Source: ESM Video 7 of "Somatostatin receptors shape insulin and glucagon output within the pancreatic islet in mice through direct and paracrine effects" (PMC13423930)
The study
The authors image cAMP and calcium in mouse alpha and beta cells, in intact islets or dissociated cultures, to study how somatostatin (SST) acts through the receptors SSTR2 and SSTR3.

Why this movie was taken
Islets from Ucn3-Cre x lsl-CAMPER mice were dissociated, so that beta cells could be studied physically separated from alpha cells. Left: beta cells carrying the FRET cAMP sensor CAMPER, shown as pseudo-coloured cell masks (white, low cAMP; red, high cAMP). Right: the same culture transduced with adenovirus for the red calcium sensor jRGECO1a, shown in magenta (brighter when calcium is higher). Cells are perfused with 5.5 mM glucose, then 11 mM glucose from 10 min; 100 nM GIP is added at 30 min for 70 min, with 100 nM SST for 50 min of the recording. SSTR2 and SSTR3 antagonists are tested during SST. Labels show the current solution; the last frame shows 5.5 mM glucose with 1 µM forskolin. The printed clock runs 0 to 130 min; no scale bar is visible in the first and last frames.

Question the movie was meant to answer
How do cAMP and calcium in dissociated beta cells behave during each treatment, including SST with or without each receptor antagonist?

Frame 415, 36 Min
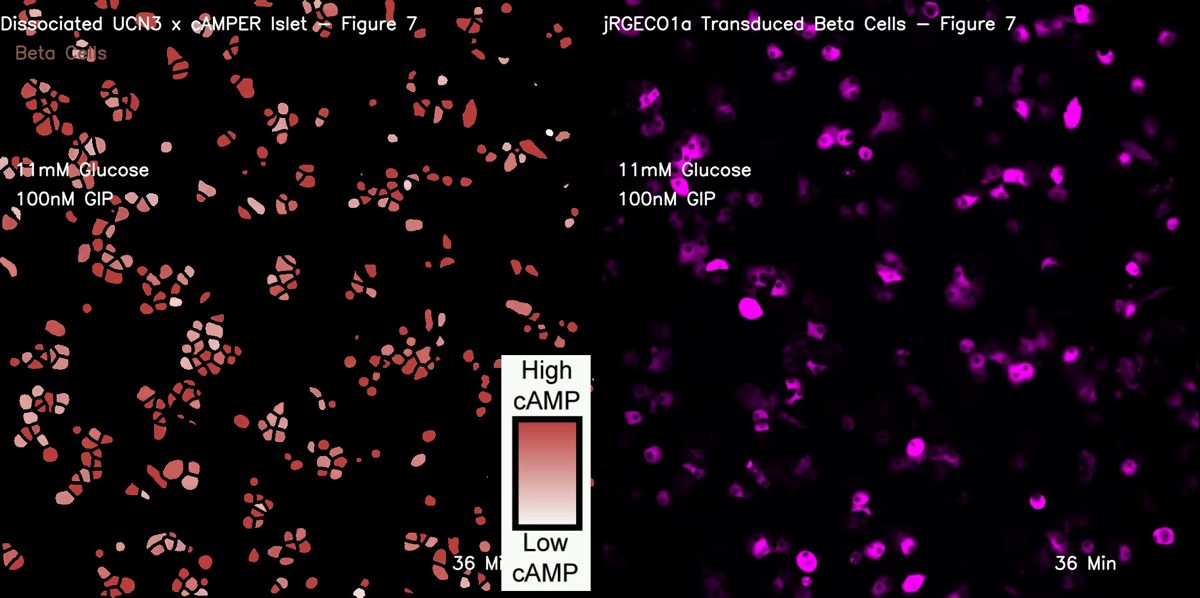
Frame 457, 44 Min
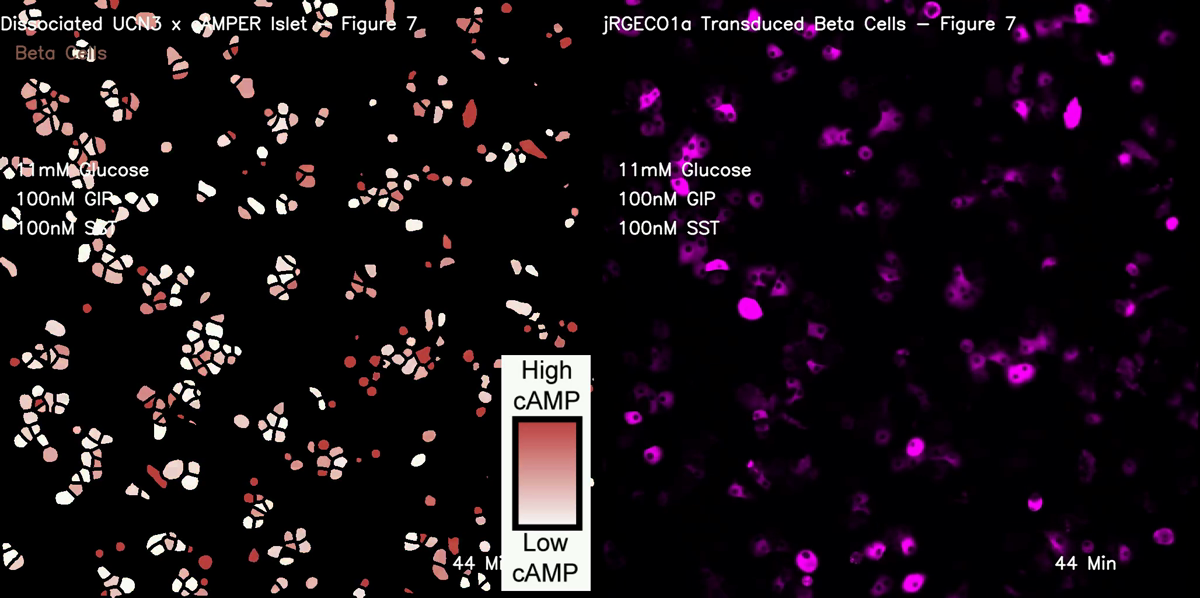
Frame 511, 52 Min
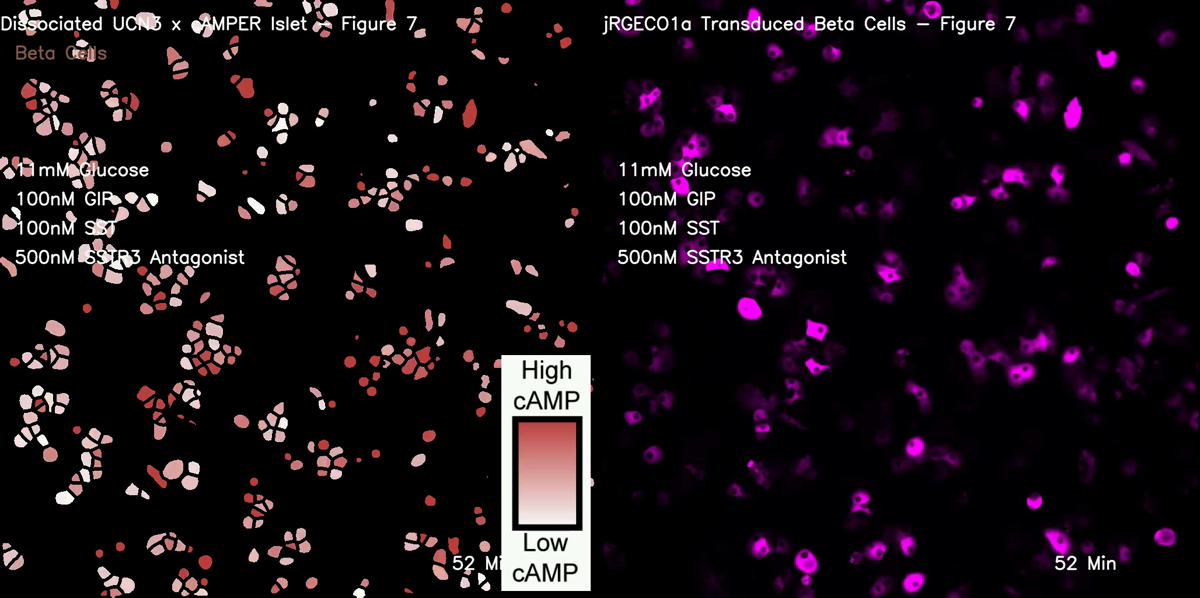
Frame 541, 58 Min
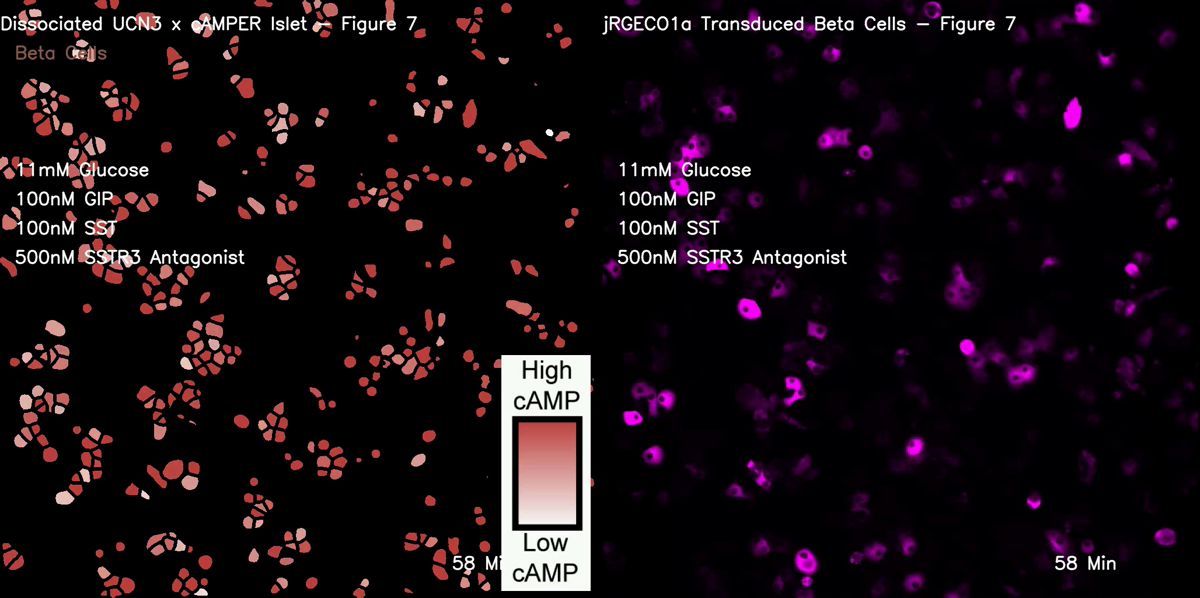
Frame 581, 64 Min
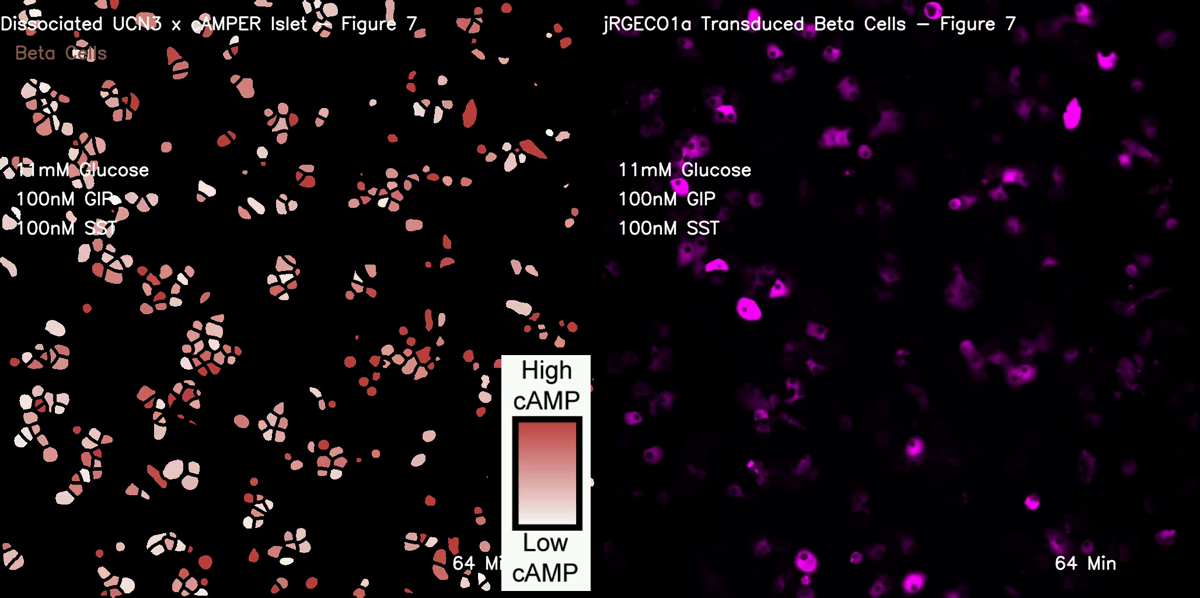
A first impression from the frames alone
Shared calcium surge, then a trough while cAMP is still high. Seen: calcium rises together near 53 min in touching and separate cells, then most are dim by 56 min (frame 529) while CAMPER is near its maximum. The first GIP response reached similar cAMP without a comparable shared surge. Inference: relief of SSTR3 signalling may depolarise the cells by a route other than bulk cAMP, such as the sodium-potassium ATPase or potassium channels. The trough could be overshoot of that pump or of calcium-activated potassium current.

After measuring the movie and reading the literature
Brief calcium rebound when somatostatin block is lifted
In one dish of separated mouse insulin cells, blocking somatostatin's receptor made calcium jump in about two thirds of responsive cells for roughly two minutes, after which most fell back to the braked level although their cAMP stayed high.

Untested first: there is no vehicle switch, no antagonist without somatostatin, no voltage or pump block, and no replicate with both messengers. Cause and mechanism are therefore inference.

Beta cells raise calcium when glucose depolarises them. Somatostatin, acting in mouse beta cells through ciliary SSTR3, restrains both that calcium and the cAMP raised by GIP. This movie follows both messengers in dissociated cells as an SSTR3 antagonist lifts the brake.

The observation is real. Within about 20 seconds of the antagonist label, calcium and cAMP rise together. Calcium rises by more than 20% in 110 of 170 responsive cells; 71 of 170 rise and then return to or below their somatostatin level, against 5 to 25 in eight comparison windows. Twenty-four were still clearly raised. The shared rise only just exceeds a shifted-trace null; the shared fall exceeds it well. Isolated cells join nearly as often as clustered ones. At 55.5-58 min cAMP is above its somatostatin level in 308 of 330 cell masks, and 70 of 102 position-matched cells combine raised cAMP with calcium at or below the somatostatin mean. "Trough" needs narrowing: after bleach correction calcium is at the early somatostatin nadir, not below it, and it stays low for many minutes.

The surge is best read as an ordinary rebound on release. The same antagonist gives a surge in an intact islet, though relief lasts longer there, and washing somatostatin away gives a rebound and dip in dissociated cells without antagonist. Against this, washout in a second intact islet is weak, and washout later in this movie gives only 10%. The SSTR2-antagonist switch also gives a smaller rise, so some switch effect is possible. The first GIP response is not a fair comparison because those cells were not braked. A Na/K-ATPase role is plausible, but published work links that pump to cAMP/PKA as well. Per-cell overshoot is disfavoured. Run-down remains open: calcium stays about 10% low after somatostatin and GIP are gone, though KCl still works.

The paper plots this event in Fig. 7a but describes only relief of both messengers. In my traces the first four minutes exceed the somatostatin baseline, but the whole labelled window does not; with bleach correction it is near equal. The reported calcium relief may therefore rest on the brief rebound. That point is worth passing on, from compressed video of one preparation pooled from two mice. The deposited raw traces could settle it.

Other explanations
1. Na/K-ATPase or K-channel route separate from bulk cAMP (first reader). For: NKA is a published SST effector (PMC9617941); calcium uncouples from bulk cAMP in 70/102 matched ROIs. Against: that paper ties the pump to cAMP/PKA as well as Src; calcium and cAMP start together. Untested here. About 30% as contributor.
2. Trough as per-cell pump or KCa overshoot. Against: non-surging cells also fell (46.6 to 34.5); surge and trough changes correlate positively, rho 0.38 with shared baseline (inflated), only 0.17-0.32 with split baselines; only 84/170 go below their SST nadir; no recovery after minutes. About 15%.
3. Run-down of calcium responsiveness. For: plateau stays at 0.91 of the GIP level after SST washout and 0.90 in 11 mM glucose alone. Against: it drops within 2 min, and KCl still gives a large rise. About 40% as contributor to the low plateau.
4. Bleaching or focus. Non-responsive cells fade smoothly, about 4-6%: too little, too slow. About 5%.
5. Solution switch. For: the SSTR2-antagonist switch gave a smaller rise (1.14) and dip (0.93), and 72/170 cells exceeded the surge threshold in a window there, so part of the count could be switch or background; no vehicle control. Against: larger effect here and the simultaneous cAMP rise. About 15% for the main surge.
6. Chance overlap of pulses: the run of rises and the shared fall make it unlikely, as do 71/170 against 5-25/170. About 3%.

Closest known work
Nearest: the source itself, PMC13423930 (opened). The trace is in Fig. 7a; left over are the per-cell counts and the unremarked short duration of the calcium relief.
PMC9617941 (Nat Commun 2022, passages opened): nearest outside paper. Same: SST, jRGECO1a with a cAMP sensor, Na/K-ATPase mechanism with cAMP/PKA and Src. Differs: intact islets, agonist addition and pump block; no SSTR3 antagonist added during SST in the passages read.
PMC10478741 (Islets 2023, passages opened): SSTR3 and cilia needed for SST suppression of calcium; antagonist pretreatment in static secretion, no acute release trace in the passages read.
PMC11914567 (EMBO J 2025, passages opened): SST lowers ciliary and cytosolic cAMP; no acute antagonist release in the passages found.

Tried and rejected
Duplicate or spliced frames and saturation: none. A background step at 56-60 min (0.2 to 0.45 grey levels) looks like faint blocky video noise at 8x gain, far too small and of the wrong sign for a trough. Perfusion-front wave: no position-timing correlation. Post-surge overshoot: disfavoured. One script failed on an index error after printing its calcium counts; its cAMP part was rerun. The matched-ROI offset was chosen to minimise distance (median 3.9 px, 18.9 px for a 60 px control shift), so some pairs may be wrong. Searches for SST-withdrawal rebound, phase resetting and incretin-evoked transient calcium found no closer paper; open-access title and abstract search cannot exclude older work.

